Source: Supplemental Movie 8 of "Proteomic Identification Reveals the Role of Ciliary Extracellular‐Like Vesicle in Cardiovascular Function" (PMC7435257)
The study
The authors examine swellings of the ciliary membrane, also called ciliary bulbs, which they name ciliary extracellular-like vesicles (cELV). They image single cultured cells from the side, so that the cilium can be seen in profile without fluorescence, and collect cilia to list their proteins.

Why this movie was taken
It accompanies the procedure in which mechanical fluid force is applied to ciliated cells to prepare cilia for proteomics. It appears to be one differential interference contrast (DIC) grey-scale panel of a live cell seen from the side, with no fluorescent marker. The first frame is labelled "Full length"; later text and blue arrows are the authors' annotations. The printed clock runs from 00:00 to 01:24, probably minutes:seconds as in the paper's other movies. The cell line, genotype, force strength, time of force onset, flow direction and scale are not given in the available text.

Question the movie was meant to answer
What happens, if anything, to the form of a primary cilium when mechanical fluid force is applied?

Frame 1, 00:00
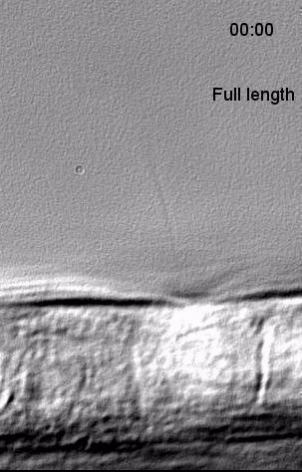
A primary cilium stands on the apical surface of a cultured cell, probably epithelial, seen in profile. The cell sits within a continuous layer, with what look like lateral borders separating it from its neighbours. In cilia generally, a basal body, derived from the mother centriole, anchors a microtubule axoneme sheathed by a membrane continuous with the plasma membrane but distinct in composition. Intraflagellar transport maintains its length, and receptors and channels in the membrane make it a sensory antenna. Primary cilia usually lack the machinery for active beating, so fluid drag bends them passively, resisted by the axoneme and its basal anchorage.

The experiment asks whether applied fluid force merely bends this cilium, makes its membrane swell, or breaks part or all of it away, which would matter for collecting cilia for proteomics.

For now the cilium is extended, as the authors' "Full length" label indicates: a slender, slightly curved shaft leans up into the medium and reaches roughly as far above the cell as the cell is tall. It shows no obvious bulb or strong bend, although the faint DIC contrast hides its lowest stretch and exact tip. A small round body in the medium has no visible connection to it; whether it is a vesicle or debris is unknown.

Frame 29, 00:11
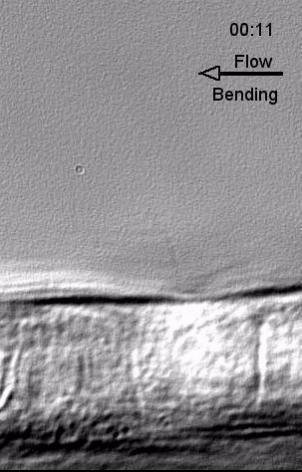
Once flow starts, the cilium gives way to drag within about one second. Before that it only sways passively, straightening from its slight curve, and at 00:05, when the flow label appears, its visible shaft reaches about 1.3 times the cell's height. By 00:06 it has folded: a short lower stretch still rises from the apical surface and ends in a compact dark spot. From 00:07 to 00:10 a faint distal stretch runs almost level downstream from that point, so the shaft has an elbow roughly 40% of the way up rather than one smooth arc. Hinged or kinked deflection under flow is known in other primary cilia (PMC3555858). Drag on the long shaft is probably flexing the axoneme until elastic resistance and basal anchorage balance the load.

The distal stretch supports the authors' "Bending" over breakage, although its far end fades and it is lost when the focus shifts at 00:11. The spot at the elbow could be a swelling, but a sharply turned shaft seen nearly end-on would look alike. The cell layer stays in place with little change in shape, so the response is largely confined to the cilium.

The small round body keeps the same place and sharpness under flow and while the focus on the cells shifts, so it is more likely dirt in the optics than a vesicle.

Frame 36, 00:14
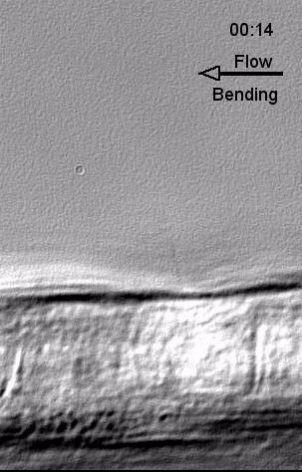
The cilium stays deflected under continued flow, with no sign that it is springing back. At 00:13 its lower stretch shows most clearly, still rising from the apical surface, with a faint patch just downstream of its top. That patch lies about where the elbow was and is probably the shaft turning over with the flow, although the level distal stretch seen until 00:10 can no longer be followed. A steady bend is what one expects when drag is balanced by the stiffness of the axoneme and its basal anchorage.

By 00:14 even the lower stretch has nearly faded. The cilium may have leaned further or swung out of the imaged plane, but the lateral borders and granules inside the cells change appearance at the same time, so a change of focus or slight tilt of the layer could explain the fading. It is not evidence of shedding. No bulb can be made out, and the cells remain attached to one another, with their overall shape little changed.

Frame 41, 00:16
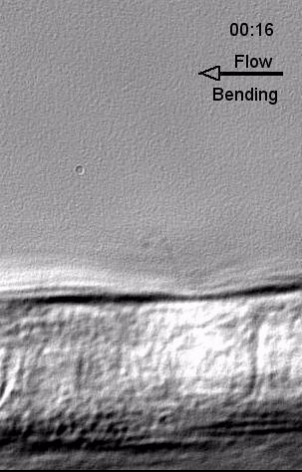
The cilium remains bent over under continuing flow, with no clear change in how far it leans. At 00:15 its lower stretch is barely traceable, with two small faint spots downstream of its top, one level with the elbow seen earlier and one lower. At 00:16 the lower one is darker and still in nearly the same place, and its partner lies a little lower than before. This fits a flexible axoneme, still held at its base, whose upper part arches downstream; the spots would then be pieces of the shaft crossing the focal plane.

Their presence weakens the idea that the whole cilium has been lost, but no continuous shaft links them to the cell, so partial breakage remains possible. Membrane swellings could also look like this, yet the spots are too faint and changeable to call bulbs. The apical edge and lateral borders again change appearance while the layer stays intact, so focus or slight tilt still contributes.

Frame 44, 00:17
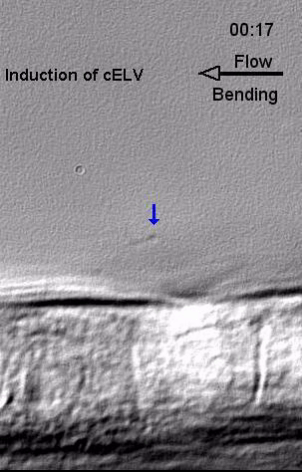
The bent cilium now shows a short stretch of shaft lying almost along the flow, with a slightly thicker spot at its upstream end that the authors mark as "Induction of cELV". The stretch slopes gently down in the downstream direction, as expected if the shaft arches over and the thicker spot lies near the bend. The cells are back in nearly the focus they had at 00:10, which makes the two moments comparable: the elbow spot now lies a little further downstream and slightly lower, so the cilium has probably bent a little more in between. No continuous shaft yet joins the stretch to the apical surface.

The marked spot sits at the elbow, where a similar dark spot was already present when the cilium first folded, so it may be curved shaft rather than a newly induced swelling. If it is real, strong curvature and drag may be pushing ciliary membrane away from the axoneme, letting membrane and fluid collect locally; that mechanism is a guess. A bulb that persists or grows, or that moves away from the bend, would be more convincing. Nothing shows it being released, and the cell layer remains intact.

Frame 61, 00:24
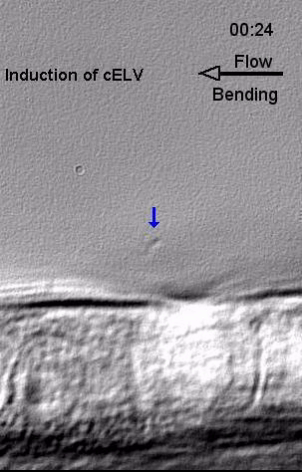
The bent cilium keeps shifting under sustained flow, and the authors now mark one or two possible swellings along it, but none keeps a constant place or clearly grows. The thicker spot lies at the downstream part of the visible stretch at 00:18, and the stretch fades by 00:20. At 00:21 a second, very faint spot is marked well downstream; by 00:22 two marked spots lie close together on a short, steeper stretch, and one mark remains at 00:24.

The cell interior and lateral borders look nearly constant from 00:18, so refocusing alone no longer explains these changes; the cilium itself is probably flexing and swinging through the focal plane. Mobile membrane bulges could shift like this, perhaps as drag redistributes loosely held ciliary membrane, but so could curved shaft seen at changing angles. The downstream spot may be distal shaft, a swelling or detached material; its disappearance alone does not show release. The cell layer stays intact, and the shaft's join to the apical surface remains untraceable.

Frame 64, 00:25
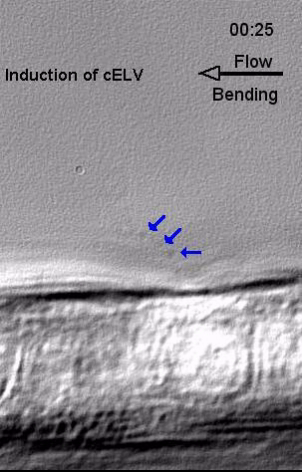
The cilium is still held downstream by the flow, and the authors now mark three sites instead of one, spaced along a line that rises from near the apical surface and leans downstream. That is the course expected of the lower, ascending shaft, whereas the short stretch at 00:24 sloped down with the flow, so a different part of the cilium, or a changed bend, has probably come into view. Further downstream and higher, an unmarked faint ring also appears, the look of a round body out of focus; it could be a swelling on the distal shaft or something unrelated.

If the three sites are real swellings, the ciliary membrane may be bulging at several points along the axoneme; tension and uneven composition can form such beads in other thin membrane tubes (PMC7018976), but that is a guess here. The material at each site is barely above background, and no bulb outline or continuous shaft can be traced. The lateral borders, granules and apical edge also change within this second, so a shift of focus or of the layer could have revealed them, and three new bulbs forming at once is not established. No release is visible, and the cell layer remains intact.

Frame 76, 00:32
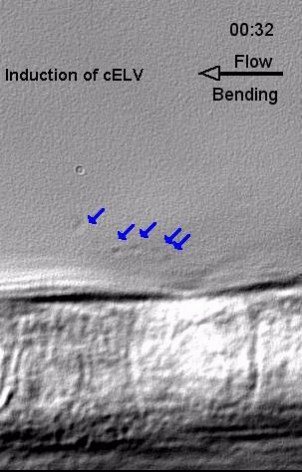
The cilium stays bent under flow, and its visible course settles from a rising line toward a shallower, more downstream path, as expected of a flexible axoneme still held at its base. At 00:26 four marked sites climb away from the apical surface; at 00:29, the next recorded image, the most downstream one dips, so the row arches. Three are marked at 00:30 and 00:31, then five at 00:32, one set apart downstream and higher.

The outlying mark is not new material. The faint ring seen at 00:25 recurs through 00:31, shifting up- and downstream, and at 00:32 tightens into a smudge, so a round body is probably moving through focus. Staying near the cilium for seven seconds of flow suggests it is tethered, perhaps as a distal bulb, although no shaft links it.

Small dark spots are now clearer than at 00:25, and the one nearest the apical surface recurs in place from 00:29, which moderately strengthens the case for real swellings. Tension or drag could be gathering ciliary membrane into beads, but that is a guess. The cell interior changes across the gap before 00:29 and again at 00:32, so the varying count may partly reflect focus, as may a wavy shaft weaving through the focal plane. No detachment is seen, and the cell layer remains intact.

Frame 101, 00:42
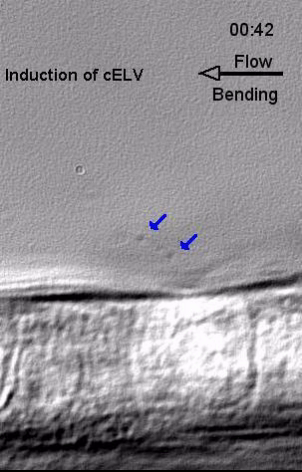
The cilium stays deflected under flow, and its distal end rises while some of its length drops out of focus. The outlying distal body climbs away from the cells by 00:37 and dips at 00:38. From 00:39 to 00:41 it climbs again as a faint, unmarked ring, and it drops a little at 00:42. It has therefore defocused, not been released. The most downstream marked spot on the row rises and dips with it until 00:39, as expected if both ride on one flexing shaft. That spot then fades, leaving two clear spots on a steeper line that hold nearly still to 00:42.

The distal body has stayed near the cilium instead of being swept downstream, so it is probably tethered, as a bulb or swollen tip. A second blurred body well upstream also hovers until 00:39, perhaps the tip of another cilium, so hovering alone would not prove the link; the shared motion is better evidence.

The spot nearest the apical surface recurs in almost the same place throughout, as expected of the stiffer, anchored lower shaft. This is the best case yet for a lasting swelling, although it does not clearly grow and a bend in the shaft could look alike. The cell layer remains intact.

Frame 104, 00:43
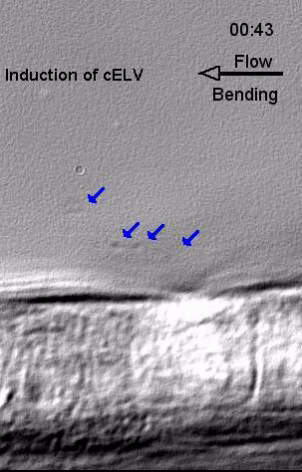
The cilium is still bent downstream, and more of its length has probably come back into view rather than new swellings having formed. Where two spots lay on a steep line at 00:42, the authors now mark four sites: a very faint one nearest the apical surface, two joined by a short stretch lying almost along the flow, and a faint smudge well downstream and higher. A flexible axoneme held at its base could take this course, with the shaft flattening in the drag and its distal part lifting again.

The smudge is the same distal body, a blurred ring a second ago and now more compact, further downstream and nearer the cells. The middle sites also lie lower, so the whole outer shaft has probably been pushed down together. The granules, lateral borders and apical edge change in the same second, so a shift of focus or of the layer could account for much of the jump from two sites to four. No shaft visibly links the distal body to the rest. The spot nearest the cell is less distinct, so its case as a lasting bulb is no stronger. The cell layer remains intact.

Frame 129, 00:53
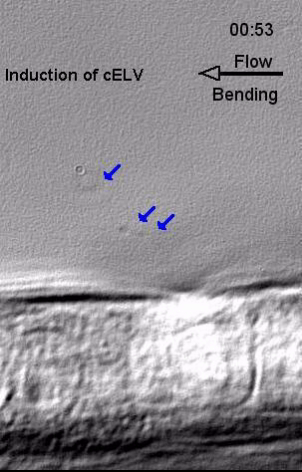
The cilium stays bent over, but its visible outer part lifts gradually away from the cells between 00:43 and 00:51, while the granules and lateral borders barely change. The middle spot rises slowly and the distal body climbs about twice as far, reaching the level of the static round speck before dropping a little by 00:53. Their rises and dips are shared from second to second, so both almost certainly ride on one flexing shaft; perhaps drag eased slightly or the elastic axoneme partly unbent. Flow strength is unknown.

The distal body is unmarked at 00:46, yet it is still there as a blurred ring, and it is darkest and most compact at 00:51. It is therefore a round bulb or swollen tip passing through focus while tethered, although no connecting shaft is seen. Other faint bodies cross the medium nearby between 00:43 and 00:49 and move on, which shows what unattached material does.

The middle spot can be followed almost throughout, making it now a better candidate for a lasting swelling than the spot nearest the cell, which is weak after 00:43. It does not clearly grow, and its neighbour comes and goes, so a bend in the shaft remains possible.

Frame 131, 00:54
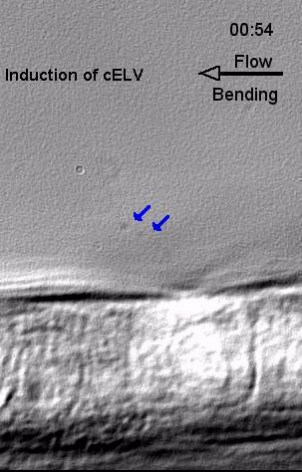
The cilium stays bent under flow, with its distal part swinging slightly upstream and away from the cells. The middle spot sits in nearly the same place, a little higher, and its neighbour toward the cell is still marked but barely above background. A lower shaft held steady between drag and the stiffness of the axoneme would look like this.

The authors stop marking the distal body at 00:54, but it is not lost: it remains as a blurred ring a short way upstream of, and higher than, its place at 00:53. Its rise accompanies the small rise of the middle spot, as expected if it is still tethered to the same shaft. The lateral border on the upstream side and the granules change contrast in the same second, so a small shift of focus or of the layer probably contributes to the blur.

The middle spot's persistence slightly strengthens it as a lasting swelling, though it shows no growth. The cell layer remains intact.

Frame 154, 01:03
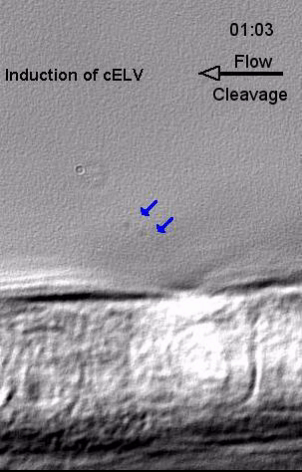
The cilium is still bent under flow. The authors change their label from "Bending" to "Cleavage" at 01:02, but no break is visible. The distal body, the part most likely to be cut off, is still in place: compact beside the static round speck from 00:55 to 00:58, it spreads into an ever wider ring by 01:03 without moving away. That is what a round bulb does when it swings out of focus while tethered.

The middle spot stays nearly in place to 00:58, dips and weakens around 01:00 to 01:01, and is back in its former position by 01:02. At 01:03 it and its inner neighbour lie along almost the same downstream-rising line, so the lower shaft is probably still tethered, and any cut would more likely lie beyond it.

Drag on a bulb could stretch the membrane neck or overload the axoneme until the distal part tears off; that is a guess. The cell interior changes only slightly, so the distal body's blurring is probably the shaft swinging out of plane. The middle spot's return keeps it a fair candidate for a lasting swelling. The cell layer remains intact.

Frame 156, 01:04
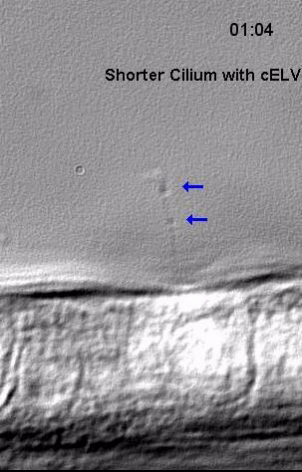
The cilium has sprung back upright, probably because the flow has dropped: the flow label is gone, and a faint shaft can be traced from near the apical surface up through two marked spots. Such recoil between two images a second apart suggests that the axoneme below the upper spot stayed elastic and its basal anchorage held, so the proximal cilium at least was bent, not lost.

Both spots remain with the shaft nearly straight, and the upper one is about three times darker than any part of the shaft before flow. This weakens my suggestion that curvature alone made them and favours real membrane swellings. Their distances from the base roughly match those of the two middle spots under flow.

The authors now call the cilium shorter, and the frames support some loss. The upper spot stands only about 0.6 as high above the apical surface as the visible tip did at 00:05, and only a small streak, turned downstream, lies beyond it. The distal body that lasted to 01:03 is gone from its place. It may have torn off, or it may have been carried in with the shaft and be the upper spot itself. No separation is caught. The granules, lateral borders and apical edge also change, so refocusing or a cut in the recording may contribute. The cell layer remains intact.

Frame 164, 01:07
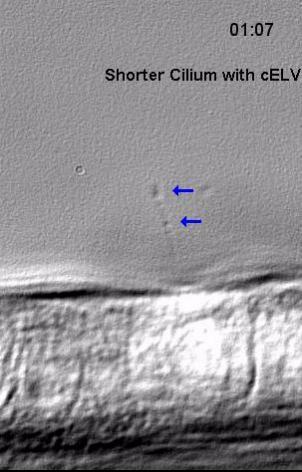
The cilium now behaves as one hinged, elastic rod. From 01:04 to 01:05 it leans a little downstream, then partly recovers and nearly steadies by 01:07. The upper spot moves about twice as far as the lower one, as expected if both ride on a shaft anchored by its basal body. Neither clearly grows, but both keep their order and spacing through the sway. This strengthens the case for lasting membrane swellings more than for passing bends in the shaft. No shaft can be traced beyond the upper spot, which fits a shortened cilium or a tip out of focus.

The downstream-turned streak at the tip is gone by 01:05. At that moment a small body shows well downstream, beside the static round speck, and at 01:06 a darker one lies as far downstream again. If these are one object, its path leads back to near the tip at 01:04, so it could be a ciliary fragment carried off. An upstream body at 01:06 that nears the cilium at 01:07 covers a similar distance, roughly half the cell height each second, so residual flow is still carrying debris and the first body could be debris too. That flow could also explain the lean. Separation itself is not seen, and the cell layer remains intact.

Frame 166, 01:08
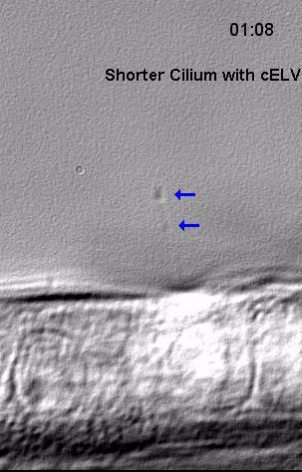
The cilium stays upright and probably straightens slightly. The upper spot moves a little back upstream over the lower one, and their spacing along the shaft barely changes, as expected if both are carried by one elastic axoneme. Both spots also sit slightly lower, but so does the neighbouring apical edge, so the whole layer or focal plane has probably shifted and the cilium has not shortened.

The upper spot stays about as dark as before while the lower one nearly disappears. Within the same second an arched outline, perhaps a nuclear envelope, and a different lateral border appear in the cell downstream, so the focal plane has changed and neither swelling can be said to have grown or been lost. The upper one's survival through this change modestly supports a real bulb. The body upstream of the cilium is gone, with no path visible.

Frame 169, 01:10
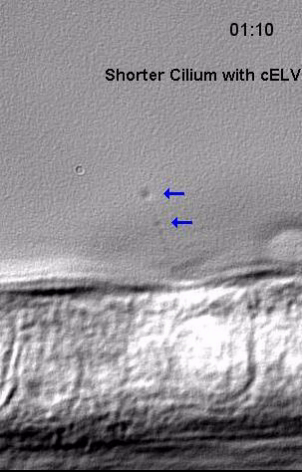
The cilium leans downstream again and once more behaves as a hinged rod: between 01:08 and 01:10, the next recorded image, the upper spot travels about one and a half times as far as the lower, while their spacing along the shaft stays nearly constant. The lateral border on the upstream side barely shifts sideways, so the cilium has tilted rather than being carried along by the layer. Weak residual flow is the likeliest push, since primary cilia rarely beat.

The lower spot is distinct again, with a hint of a further speck below it toward the apical surface, so its near-loss at 01:08 was probably a matter of focus. Two sites keeping their order through another sway favour lasting swellings, although neither has clearly grown.

The apical edge and lower spot are both slightly higher and the arched outline has gone, so the focal plane has shifted again. In this new plane a smooth dome stands above the apical surface well upstream. It could be a bleb or part of another cell entering focus, and its first appearance across a missing second says nothing about when it formed. No release from the cilium is visible.

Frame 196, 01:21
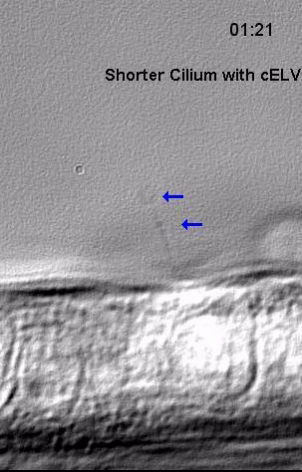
The cilium sways as an anchored elastic rod, with no lasting change in its bend. The upper spot drifts slightly downstream until 01:13, swings back upstream by 01:15, returns downstream by 01:20 and reverses again by 01:21. The lower spot follows with a third to a half of that travel while the cell layer hardly shifts, so fluctuating residual flow is the likeliest cause.

The upper spot is often darker on the downstream side of the sway and fainter on the upstream side, when the lower shaft shows better, so the rod probably also tilts through the focal plane. At 01:21 it fades to a faint ring, the look of a round body out of focus, not of release; it recovered from a lesser fade by 01:19. The shaft can now be traced from the lower spot almost to the apical surface, the clearest sign yet that this spot sits on a tethered axoneme. Neither swelling clearly grows.

The smooth, featureless dome on the upstream side enlarges steadily, rising by about a tenth of the cell height and widening by a similar amount in eleven seconds, while the cell interiors and apical edge stay in place. A stable focus makes a slow bleb more likely than a cell drifting into view. Blebs are pushed out by cytoplasmic pressure (PMC3989058); no cause can be seen here. A dark body in the medium at 01:15, high and upstream, is probably drifting debris.

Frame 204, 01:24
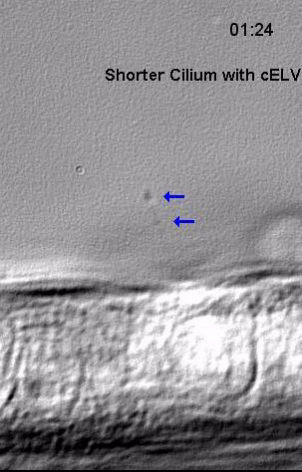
The cilium makes one more passive sway, and its upper spot recovers, so the near-loss at 01:21 was not release. Both spots shift downstream by 01:22, the upper one further, then drift back by 01:24 while the apical edge stays still, as expected of a shaft hinged at its base. Of these last seconds the upper spot is darkest at 01:24, despite moving back upstream, so its darkness does not simply follow swing direction; movement through focus or a changing swelling could each alter its contrast. The third site marked at 01:23, just below the lower spot, is barely above background and unmarked a second later, so a new bulb is not established. The upstream dome keeps enlarging slowly.

Overall, flow folded this cilium, which recoiled elastically and kept two probable membrane swellings about twenty seconds later. The visible shaft still ends at the upper spot, about 0.6 of its original height, and the distal body that rode on it until 01:03 has not reappeared as a separate distal feature. Loss of the distal part is therefore likely, but cleavage was never directly seen, and a tip out of focus cannot be excluded. Swelling induced by force is plausible. The cell layer stays intact.

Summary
A primary cilium is a microtubule axoneme wrapped in specialised membrane and anchored to the cell by a basal body, so flow bends it passively against its own stiffness. At 00:00 it stands slender and nearly straight on the apical surface, with no obvious bulb, and by 00:05 its visible tip reaches about 1.3 cell heights. Flow is labelled at 00:05. By 00:06 the cilium has folded at an elbow about 40% of the way up, and until 00:10 its distal shaft lies almost along the flow. It stays deflected until about 01:03. Small dark spots appear along it, and from 00:25 a round distal body rides further out, drifting in and out of focus. It rises and falls with the middle spot, so it is very probably tethered to the same shaft, and it is still there when "Cleavage" is labelled at 01:02. By 01:04, after the flow label disappears, the cilium is upright again, carrying two spots that persist to 01:24; the distal body is no longer in its place. The outer spot generally sways further than the inner one, as expected of a hinged, elastic shaft. The cell layer remains intact throughout.

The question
The movie answers partly. It clearly shows flow bending the cilium and the cilium recoiling (00:00, 00:06, 01:04). It moderately supports swelling: no part of the shaft before flow is nearly as dark as the upper spot afterward, and two spots keep their order through recoil and sway (01:07, 01:24). Earlier spots, especially the one at the elbow (00:06, 00:17), could be bent shaft. Shortening is likely: the upper spot stands at about 0.6 of the height of the tip at 00:05, and no lasting shaft shows beyond it, though a tip out of focus is possible. Cleavage was not seen. Focus shifted several times, and without a no-flow control force cannot be proven the cause of the swellings. In the study's Movie 2 another cilium already carries a tip bulb before flow, bends, and recovers to about its former height with the bulb still on it. Bulbs therefore need not arise from flow, and bending need not shorten a cilium.

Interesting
1. The cilium recovers between two images a second apart and then pivots near its base, so the proximal axoneme and basal anchorage probably survive the load. I am fairly confident, although a cut in the recording is possible; in other work primary cilia return slowly after flow (PMC3555858). Fast imaging of labelled axonemes during stepped flow would test this.

2. The distal body vanishes from its place at the moment of recoil (01:03 to 01:04). A streak at the tip is then gone by 01:05, when a small body appears downstream; at 01:06 a darker one lies further on. This could be a ciliary fragment leaving, or debris, since another body drifts past at similar speed; the distal body could also have become the upper spot. Confidence is low. Imaging a ciliary membrane marker at ten or more frames per second through flow stop would decide.

3. A smooth dome above the upstream neighbour, first seen at 01:10, enlarges steadily to 01:24 while the cells beside it stay in focus and in place. A slow bleb, with membrane lifting from the cortex, is the likeliest reading, but whether flow caused it is unknown because its onset was missed. Confidence is moderate for a bleb and low for the cause; membrane and actin markers in a z-stack, with and without flow, would test both.

